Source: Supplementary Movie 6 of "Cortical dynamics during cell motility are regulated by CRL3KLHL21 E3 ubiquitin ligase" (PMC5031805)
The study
The authors ask what KLHL21, an adaptor protein of a Cul3 E3 ubiquitin ligase, does in migrating cells, and whether it is connected to EB1, a protein that tracks growing microtubule plus ends.

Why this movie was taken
It is an enlarged zone, at the cell edge, of Supplementary Movie 5. U2OS cells depleted of endogenous EB1 by siRNA express GFP-EB1 or GFP-EB1 K100R (lysine 100 changed to arginine, which cannot accept ubiquitin there). They sit on fibronectin-coated crossbow micropatterns, which impose a defined, polarized shape. Four labelled panels: top, control siRNA (Si CTL); bottom, KLHL21 siRNA; left, GFP-EB1; right, GFP-EB1 K100R. GFP is shown in inverted grey (dark = signal); EB1 comets mark microtubule ends. Wide-field microscopy; the methods give one small z-stack every 500 ms for this assay, with deconvolution. No clock or scale bar is visible.

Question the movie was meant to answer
How do EB1-marked microtubule ends behave at the cell cortex, and does this depend on KLHL21 or on lysine 100 of EB1?

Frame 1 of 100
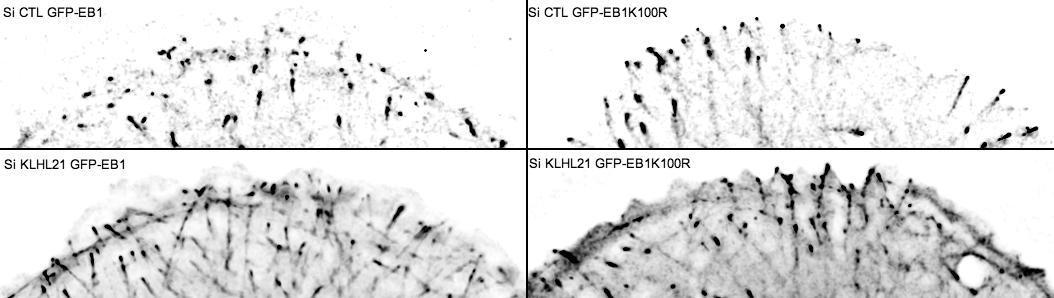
Each U2OS cell sends microtubules from its interior toward a curved, pattern-defined edge, and GFP-EB1 shows which ends are growing. EB1 is known to bind the young tubulin cap behind a growing plus end and to leave as the lattice matures, so a comet marks growth and normally fades when growth stops. At the cortex an end may pause, be captured, bend along the edge or switch to shrinkage. The experiment asks whether Cul3-KLHL21, probably by ubiquitinating EB1 at lysine 100, influences that choice.

All four cells contain growing ends, many of them pointing outward as short radial comets. In the control GFP-EB1 cell, the comets are scattered through the periphery, with some near the margin. With K100R, compact tips already line much of the edge, suggesting that ends gather at the cortex, though one frame cannot tell lingering from frequent arrival. In the KLHL21-depleted GFP-EB1 cell, many tips lie along or behind an arc, with a thin, comet-poor rim beyond. The depleted K100R cell has tips reaching a scalloped edge. Both depleted cells also show EB1 along fibres and diffuse in the cytoplasm, which could reflect higher expression or processing rather than KLHL21 loss. Dwell time must come from later frames.

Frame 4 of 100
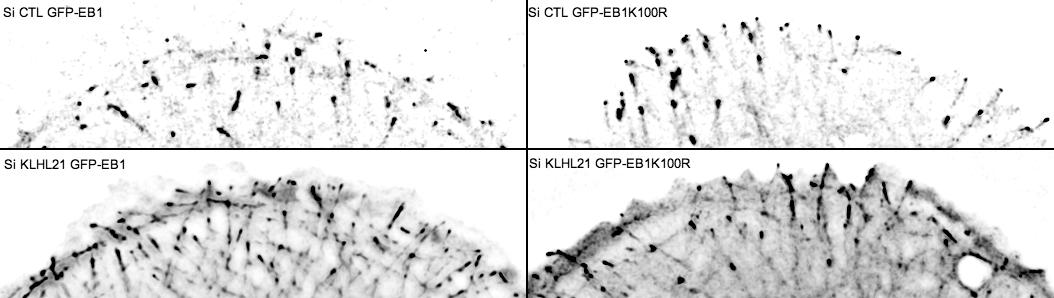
Individual plus ends can now be followed, and they separate into growing ends and ends held at the cortex. In the control K100R cell, interior comets move outward in small steps, as expected for tubulin addition, while much of the rim keeps its EB1-positive tips in nearly the same places. A newly arrived tip on the sparse side then stays near the edge. This supports lingering over mere frequent arrival, at least briefly, though rapid replacement along shared tracks remains possible.

In the control GFP-EB1 cell, the peripheral comet pattern changes more from frame to frame, and one outer tip appears to slide along the margin, suggesting shorter cortical stays. In both KLHL21-depleted cells, some EB1-positive ends barely move: a long streak near the edge with GFP-EB1, and tips in the points of the scalloped margin with K100R. They are probably stalled or anchored, but this short interval cannot establish total dwell time.

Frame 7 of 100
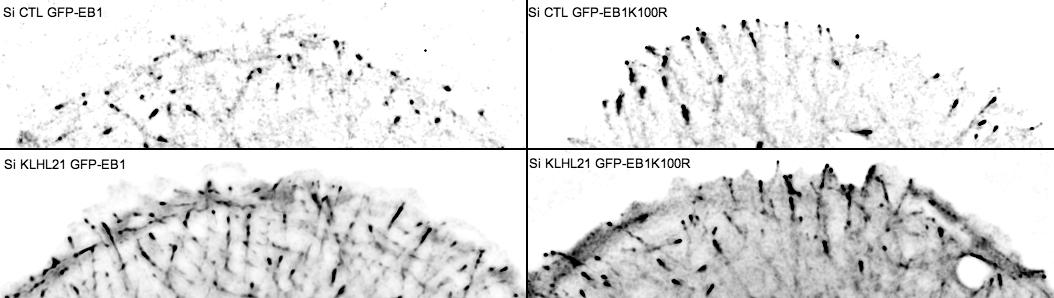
In the control K100R cell, several microtubules grow toward the rim along shared tracks, so both arrival and lingering feed the cortical row. A cluster of ends advances to the margin over successive frames and its EB1 signal shrinks there, while two more comets follow outward behind it. Bundled or guided microtubules could produce such a queue. Meanwhile, much of the rim's dense side keeps its tips in nearly the same places. The newly arrived tip on the sparse side, which I described as staying, has now faded, so K100R does not hold every end.

In the control GFP-EB1 cell, margin comets are replaced or shift almost every frame, consistent with brief contacts. In the depleted cells, the long GFP-EB1 streak and the K100R tips in the scallop points remain in place while interior comets change position around them. That supports local stalling or anchoring at the cortex rather than a general arrest of microtubule growth.

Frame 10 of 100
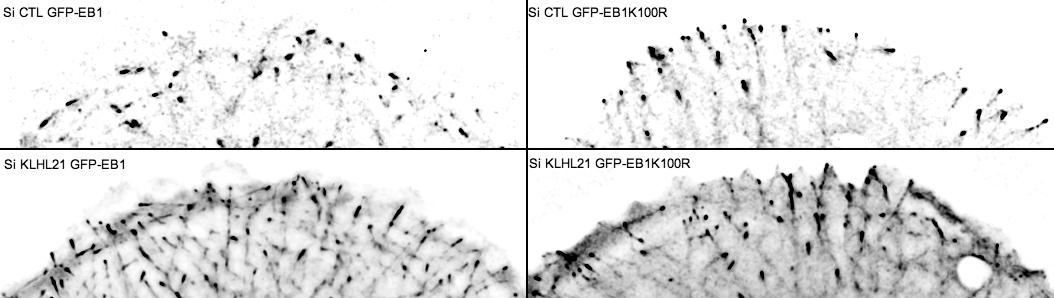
In the control GFP-EB1 cell, microtubules reaching the flank keep growing along the edge rather than stopping. A pair of comets, one behind the other, travels sideways toward the cell's flank in successive frames, probably on neighbouring or bundled microtubules deflected by the curved cortex. Some tips near the opposite shoulder barely shift, so short contacts are not universal even in this cell.

In the control K100R cell, separate ends converge on one rim site and hold there as a compact EB1-positive cluster, which fits capture of successive arrivals. On the sparse side, one tip stays put while a newly arrived neighbour creeps along the margin, so this mutant still permits edge-following growth.

With KLHL21 depleted, a GFP-EB1 end runs along the arc and then slows almost to a stop. The long streak persists, though an adjacent one shortens, showing that not every hold lasts. K100R tips remain in the scallop points.

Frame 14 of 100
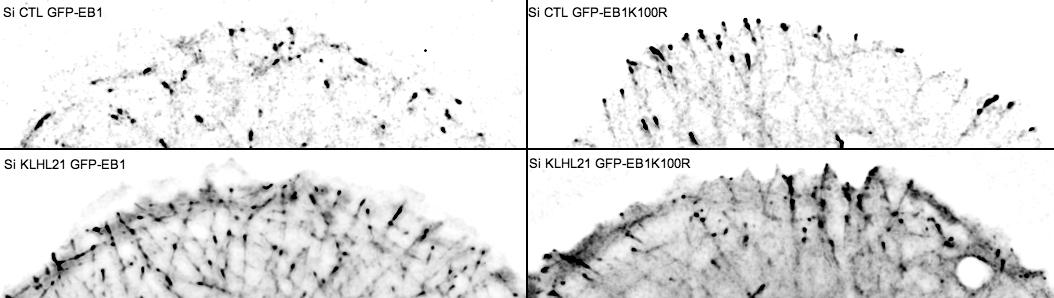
Microtubules in the control K100R cell now slow as they near the rim, which suggests that resistance or capture near the cortex checks growth. One comet behind the cluster noted earlier takes a large step outward, then progressively smaller ones, and stays EB1-positive just behind it. A neighbour also slows on approach, so a tip can keep its EB1 while barely advancing. Farther inside, two ends grow outward side by side and a third enters behind them, so supply continues. The cluster itself loosens into separate tips and tightens again, meaning the site outlasts a fixed arrangement of ends; some exchange is likely.

In the control GFP-EB1 cell, the edge-following pair on the flank loses its EB1 signal within a few frames, leaving only weak tips there. Growth along the edge has probably paused or ended, though loss of focus is possible.

In the depleted cells, the long GFP-EB1 streak and the K100R tips in the scallop points still hold.

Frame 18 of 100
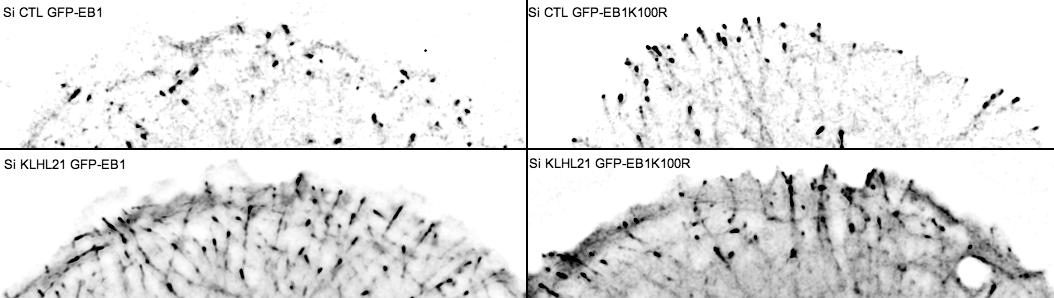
In the control GFP-EB1 cell, microtubules complete short growth runs and then lose EB1, some at the cortex and others before reaching it. One inner comet advances outward steadily, then dims abruptly while still well inside the cell; a neighbour heading toward the shoulder also fades. Near the margin, two other comets disappear within a frame or two of their last outward step. Loss of the EB1-binding cap, through pausing or catastrophe, is the likeliest cause, though shrinkage itself is not visible and ends could leave focus. Fresh comets nearby keep growth going, so these losses are individual, not a global stop.

In the control K100R cell, most of the dense rim keeps its tips while more ends approach from behind. An isolated sparse-side tip has nearly lost its signal, so cortical holding appears site-dependent.

With KLHL21 depleted, the long GFP-EB1 streak and the K100R tips in the scallop points persist again, while interior comets turn over, strengthening the case for local anchoring or stalling.

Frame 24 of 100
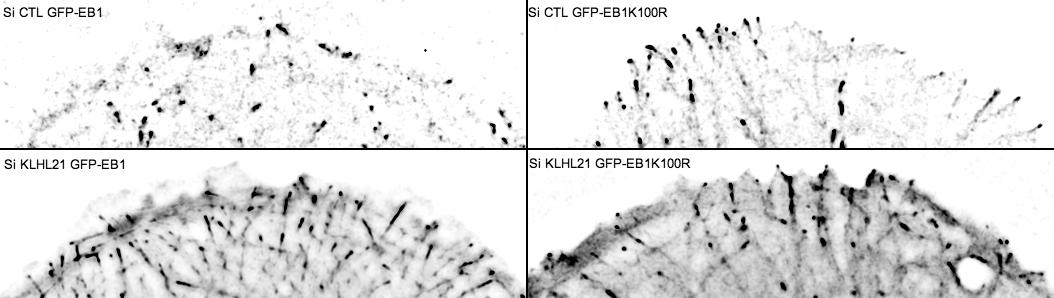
Microtubules in the control K100R cell keep supplying new ends along shared tracks. Several comets follow one another outward, forming a file of at least three by this frame. Two more enter nearby: the leader takes shorter steps as it advances, and its follower fades within about two frames while still well inside. K100R ends can therefore lose EB1 without reaching the cortex. Most dense-rim tips persist, but those beside the apex, toward the sparse side, have now mostly faded, so holding remains local and finite.

In the control GFP-EB1 cell, a short chain of EB1-positive ends forms along the shoulder, consistent with edge-following growth, while EB1 remains near the apex.

In the depleted K100R cell, the thick streak running into a scallop point persists throughout. One comet moves sideways until it merges with the streak, suggesting a microtubule bundle holding several ends, though crossing at another depth is possible. The long GFP-EB1 streak in the other depleted cell also holds.

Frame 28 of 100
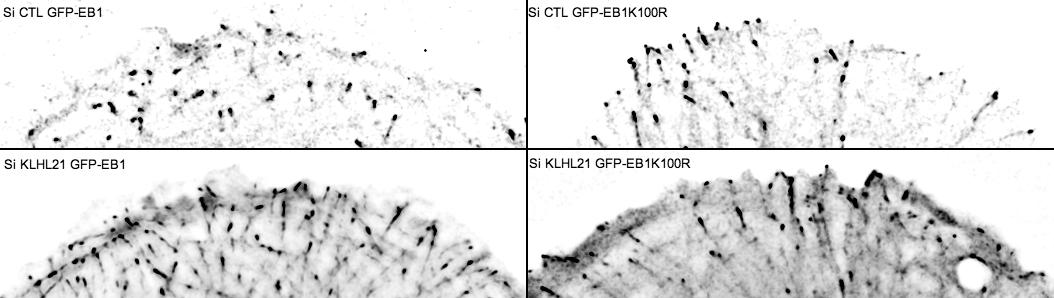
In the KLHL21-depleted GFP-EB1 cell, microtubules now gather at one site on the arc: a compact EB1 patch holds there, then several comets arrive from inside, and the group remains EB1-positive through this frame. A thin-stemmed tip just beyond the arc nearby also barely moves. Repeated arrival with slow release would build such a cluster, probably at a local anchoring site. The long streak in this cell and the K100R tips in the scallop points still hold.

In the control GFP-EB1 cell, two ends grow outward side by side in fairly even steps, while a third takes shorter steps and dims well inside the cell. Another runs outward, leaving a faint EB1 trail that fades once its tip is lost, consistent with a maturing lattice. The shoulder chain has mostly dispersed.

In the control K100R cell, the file advances toward the sparse rim, and a flank tip with a long EB1 tail stays in place while a neighbour fades.

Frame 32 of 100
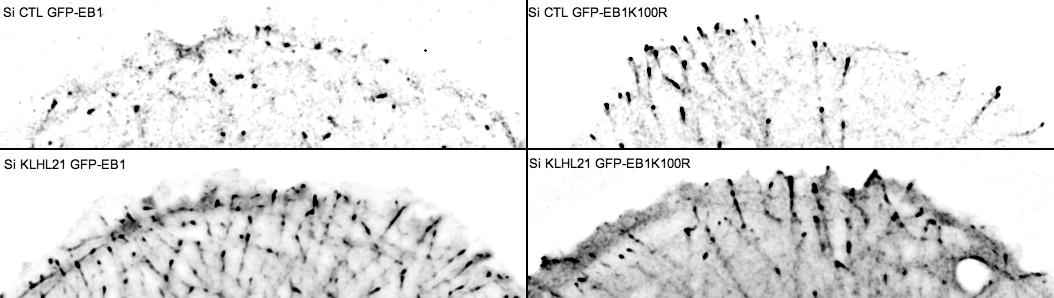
In the control GFP-EB1 cell, microtubules keep growing as separate short runs. Two ends that grew side by side converge and continue outward as one elongated comet, probably crossing or following a common track. A neighbour grows obliquely and then takes shorter steps. Another interior end loses EB1 within two frames, well short of the cortex, while fresh comets enter behind it, so termination inside the cell is still balanced by new growth.

In the control K100R cell, leading ends of the file now barely advance on the sparse side of the apex and stay EB1-positive, one with a long tail. Holding can therefore be re-established where tips had faded. The long-tailed flank tip also persists, but the outermost one advances slightly and fades.

In the KLHL21-depleted GFP-EB1 cell, the cluster on the arc thins to smaller tips, so even that site releases ends or they lose EB1; another end nearby stalls. The long streak and K100R scallop tips still hold.

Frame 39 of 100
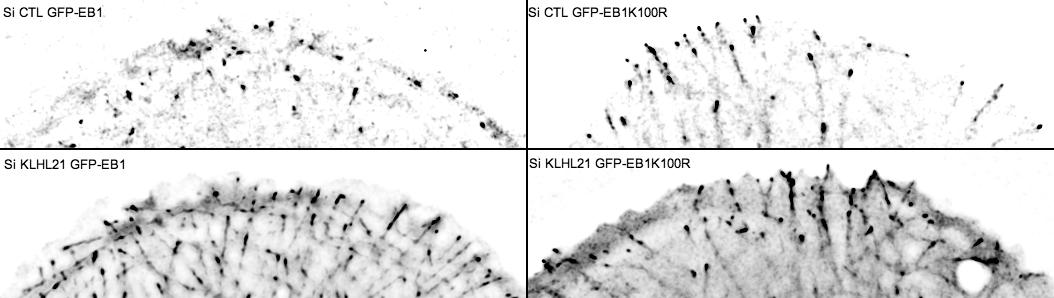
Microtubules in the control K100R cell now feed the rim site described earlier, lined up one behind another. The compact cluster first loosens, while a group of comets inside it separates into a file of individual tips. These ends then move outward along nearly the same line, and their spacing closes until the front of the file becomes a thick EB1-positive streak ending at the margin. Repeated arrival with slow release explains this well, and a shared bundle probably guides the ends, although which tips merge cannot be resolved. Nearby, another end slows markedly before reaching the rim, yet keeps its EB1 and a long trailing signal, so slow growth does not immediately remove EB1. The long-tailed flank tip and most rim tips also persist.

In the control GFP-EB1 cell, interior comets still turn over quickly, while a few ends now line the flank, consistent with renewed edge-following growth.

With KLHL21 depleted, the long GFP-EB1 streak and the main K100R scallop tips hold, but the K100R file behind them thins, so EB1 is not retained uniformly along those tracks.

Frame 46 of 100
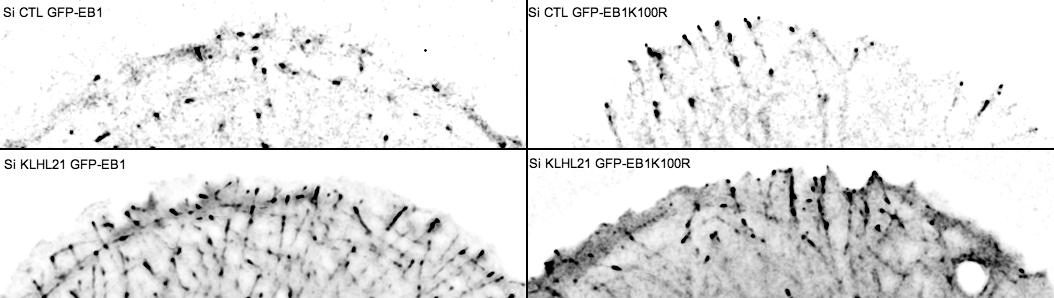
In the control GFP-EB1 cell, one microtubule now grows along the edge while still well behind the margin. Its comet runs toward the flank in successive steps, leaving a faint EB1 trail, and other EB1-positive ends line up behind it. A shared bundle or an actin barrier could guide such growth; neither is labelled. Farther inside, two ends grow outward side by side in shortening steps, and one nearly loses its EB1 by this frame. Turnover therefore continues both at the margin and in the interior.

In the control K100R cell, the thick streak at the rim site breaks into separate tips, and a dense patch then re-forms as more ends close in from behind. The site, rather than one fixed set of ends, outlasts the exchange. Tips along the neighbouring dense rim and on the flank persist.

With KLHL21 depleted, the long GFP-EB1 streak and main K100R scallop tips still hold. The K100R tracks behind them again carry several ends, so the earlier thinning was temporary.

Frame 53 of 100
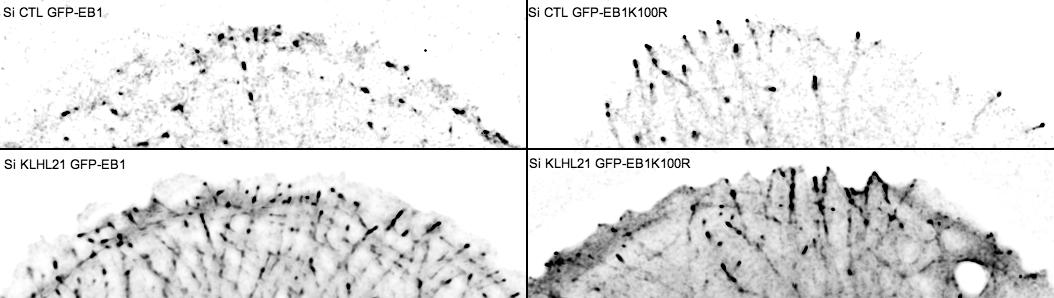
In the control GFP-EB1 cell, microtubules now supply the apex one behind another. Successive comets climb a shared track in even steps, and by this frame a row of EB1-positive tips lines the apical cortex. The thick patch on the neighbouring shoulder breaks up, partly re-forms, then scatters into small tips, so EB1 accumulation there is brief. Control ends can therefore gather at the cortex too; the difference from K100R probably lies in how long they stay.

In the control K100R cell, most dense-rim tips persist. On the flank, the thick tip behind the edge advances to the margin and stays there as its trail thins. A new outermost tip arrives and then barely moves. Beside the apex, one of two held tips fades while its neighbour stays, so release is individual.

With KLHL21 depleted, the long GFP-EB1 streak still holds. In the K100R cell, comets approach the scallop points, and EB1 now also lines the margin between two of them, suggesting that ends bend along the edge there.

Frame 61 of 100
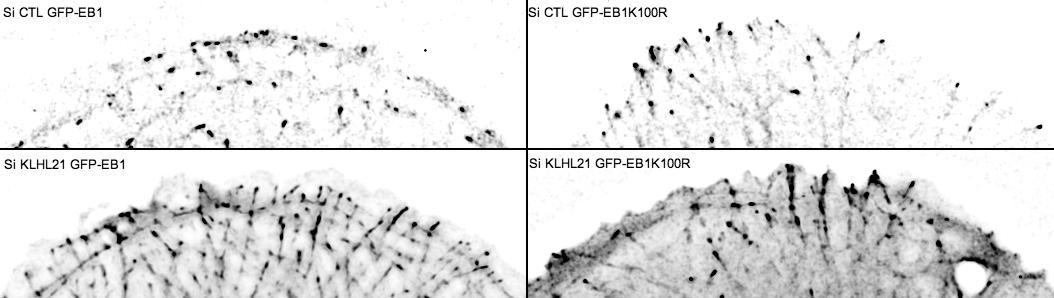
In the control GFP-EB1 cell, microtubules that gathered at the apex now mostly give way to edge-following growth. The climbing comet joins the apical row, then the thick tips there disperse within a few frames. A line of small EB1-positive tips extends sideways along the margin toward the shoulder. The rounded cortex probably deflects these ends rather than holding them. Just behind it, two comets converge and slow, leaving one visible tip with a faint trail, so slowing near the edge is not unique to K100R.

In the control K100R cell, the rim site thickens again and neighbouring tips persist. The long-tailed flank tip, held for several frames at the margin, finally fades as another end arrives nearby; its stay is long but finite.

With KLHL21 depleted, the long GFP-EB1 streak holds, and ends line up in a new file farther inside. In the K100R cell, the EB1 line between two scallop points breaks into separate tips, while those in the points remain, favouring the points as the holding sites.

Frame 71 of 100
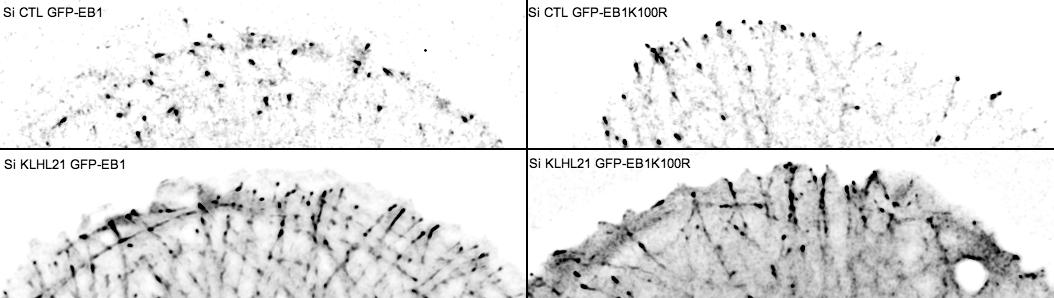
In the control GFP-EB1 cell, the microtubule ends that had spread along the apex keep growing or lose EB1 rather than accumulate. Tips along the apical line lengthen into short comets lying parallel to the edge, then scatter into smaller ones. Almost no EB1 lies outside this line until late in the interval, when one end advances outward past it. Either a small protrusion carries that end, or the line is an arc, perhaps actin, just behind a thin EB1-poor rim; both would turn arriving ends sideways.

In the control K100R cell, most dense-rim tips stay, and the rim site spreads, then closes into a dense cluster again. One interior comet instead runs sideways across the radial tracks in steady steps and weakens by the end, so K100R does not prevent growth away from the cortex. A thick tip on the sparse flank barely moves.

With KLHL21 depleted, the long GFP-EB1 streak holds. On the opposite shoulder a second thick, radial streak consolidates where fibres meet the arc and then stays put, so a holding site can form anew. EB1 also lines the arc more continuously. The K100R scallop tips stay, but one thick streak there breaks into beads, probably separate ends in a bundle.

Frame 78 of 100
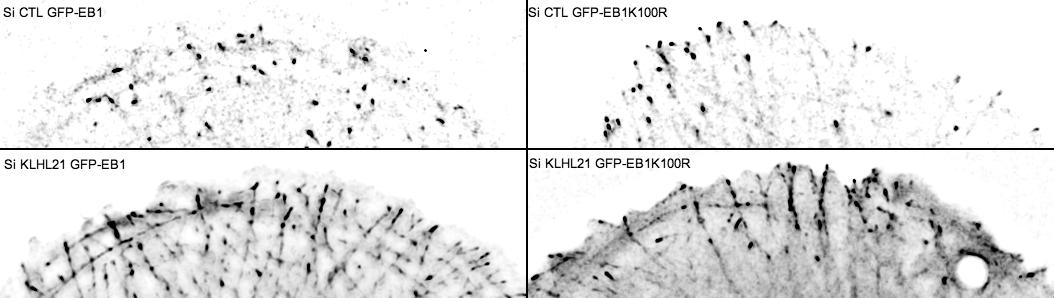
In the control GFP-EB1 cell, microtubules travelling together now separate, and at least one stops growing inside the cell. A tight group of comets splits into three tips that fan apart, two of them leaving a V-shaped EB1 trail. One branch advances in shortening steps, then its tip and trail fade within about two frames (4 s). EB1 probably leaves the older lattice as growth slows, with no cortical contact needed.

In the control K100R cell, EB1 weakens on part of the rim: tips just beyond the apex, toward the sparse side, are mostly lost, and the thick flank tip that had barely moved dims. Pausing and catastrophe both end an EB comet (PMC5383399), so these ends may have stopped in place or shrunk away, and EB1 alone cannot say whether they were released. The dense rim site loosens into separate tips while more comets approach, and many dense-side tips remain.

With KLHL21 depleted, the long GFP-EB1 streak holds but thins. The two thick central K100R streaks also hold, while a neighbouring scallop cluster scatters into smaller tips, so retention there is site-specific too.

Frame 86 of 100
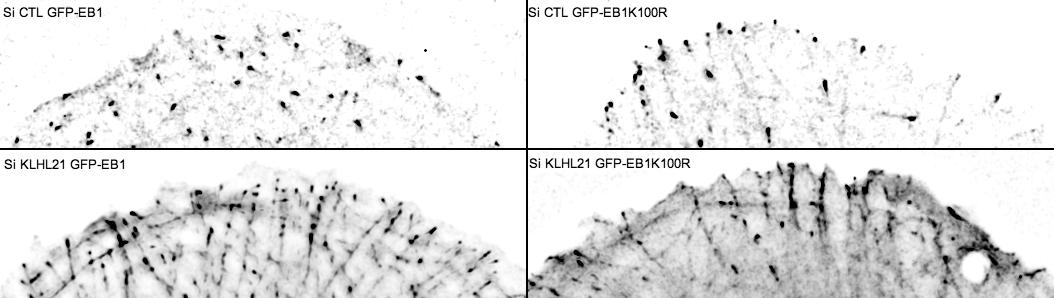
In the control GFP-EB1 cell, one microtubule now grows along the shoulder edge. Its comet advances in successive steps away from the apex, dims briefly, then reappears farther along the same line, possibly as a second end. The diffuse EB1 band along this edge was already there before the comet passed, so it is not simply its trail; a thicker or ruffling cortex, or an underlying bundle, could produce it. The beaded row behind it disperses within a frame or so, so this cell still combines gliding with rapid loss of EB1.

In the control K100R cell, most dense-rim tips persist. Beyond the apex, where EB1 had weakened, a thick tip appears and then barely moves, showing that the site can hold ends again. Another end keeps a long sideways trail.

With KLHL21 depleted, the GFP-EB1 streak lying along the arc fades over several frames, while a small tip in the thin rim just beyond stays put. The long radial streak thins and breaks into beads as other ends line up beside it, so its EB1 is not permanently fixed. The central K100R streaks persist, and the scattered scallop cluster partly realigns into short streaks.

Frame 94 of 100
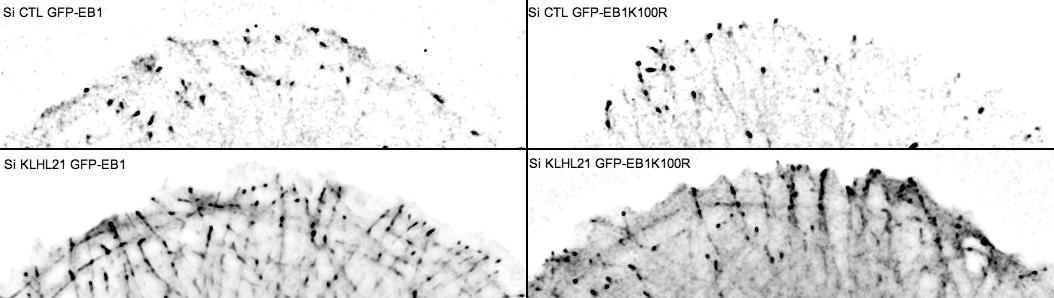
In the KLHL21-depleted GFP-EB1 cell, microtubules end beside the thick shoulder streak, which is a different structure from the long streak on the other side of the cell, and are held for different times. Several small EB1-positive tips line up there and mostly fade within a few frames. One end stays, an inner comet closes in behind it, and the site becomes a thick tip with a long trail that barely advances. Arrival on a shared track would explain this. The shoulder streak and the stemmed tip in the thin rim still hold, whereas the original long streak is now thin, beaded and flanked by other ends.

In the depleted K100R cell, EB1-positive ends gather in a diffuse lobe beside the scallop cluster that had scattered, while one central streak becomes beaded. A GFP-free compartment near the flank, probably a vacuole, loses more than half its clear area as an EB1-marked line, probably a microtubule, comes to cross it; shrinkage or a change of focus would both fit.

In the control K100R cell, ends again crowd the dense rim site, then spread into tips lying partly sideways. The long sideways trail vanishes at once and the tip beyond the apex mostly fades.

In the control GFP-EB1 cell, flank comets thin out, then new ones repopulate the interior, so rapid turnover continues.

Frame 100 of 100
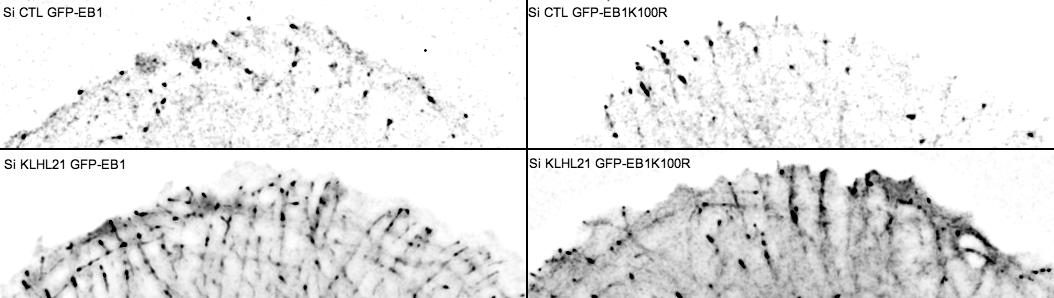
In the control GFP-EB1 cell, microtubules keep turning over to the end of the movie. Comets move through the periphery and disappear within a few frames, and the thick tips on the shoulder patch fade quickly, leaving only diffuse EB1. Just inside the apex, a column of small EB1-positive ends gathers into one thick tip, so shared tracks concentrate ends without K100R too.

In the control K100R cell, ends pack at the dense rim site, then separate into short radial streaks, while many neighbouring tips hold.

With KLHL21 depleted, GFP-EB1 ends fan out from one site on the arc; one tip just beyond it barely shifts while neighbours rearrange. One central K100R streak persists, while the other fades toward the edge and keeps most EB1 farther inside. The vacuole-like compartment has not recovered: EB1-marked lines now divide what remains of it.

Overall, the cells differ in how ends meet the cortex. Control GFP-EB1 ends near the edge mostly run along it; K100R ends arrive head-on and keep EB1 at fixed rim sites, and KLHL21 loss also brings bright, stationary EB1 near the edge. This is consistent with ubiquitination of EB1 aiding release, but one cell per condition, with differing background signal, cannot prove it.

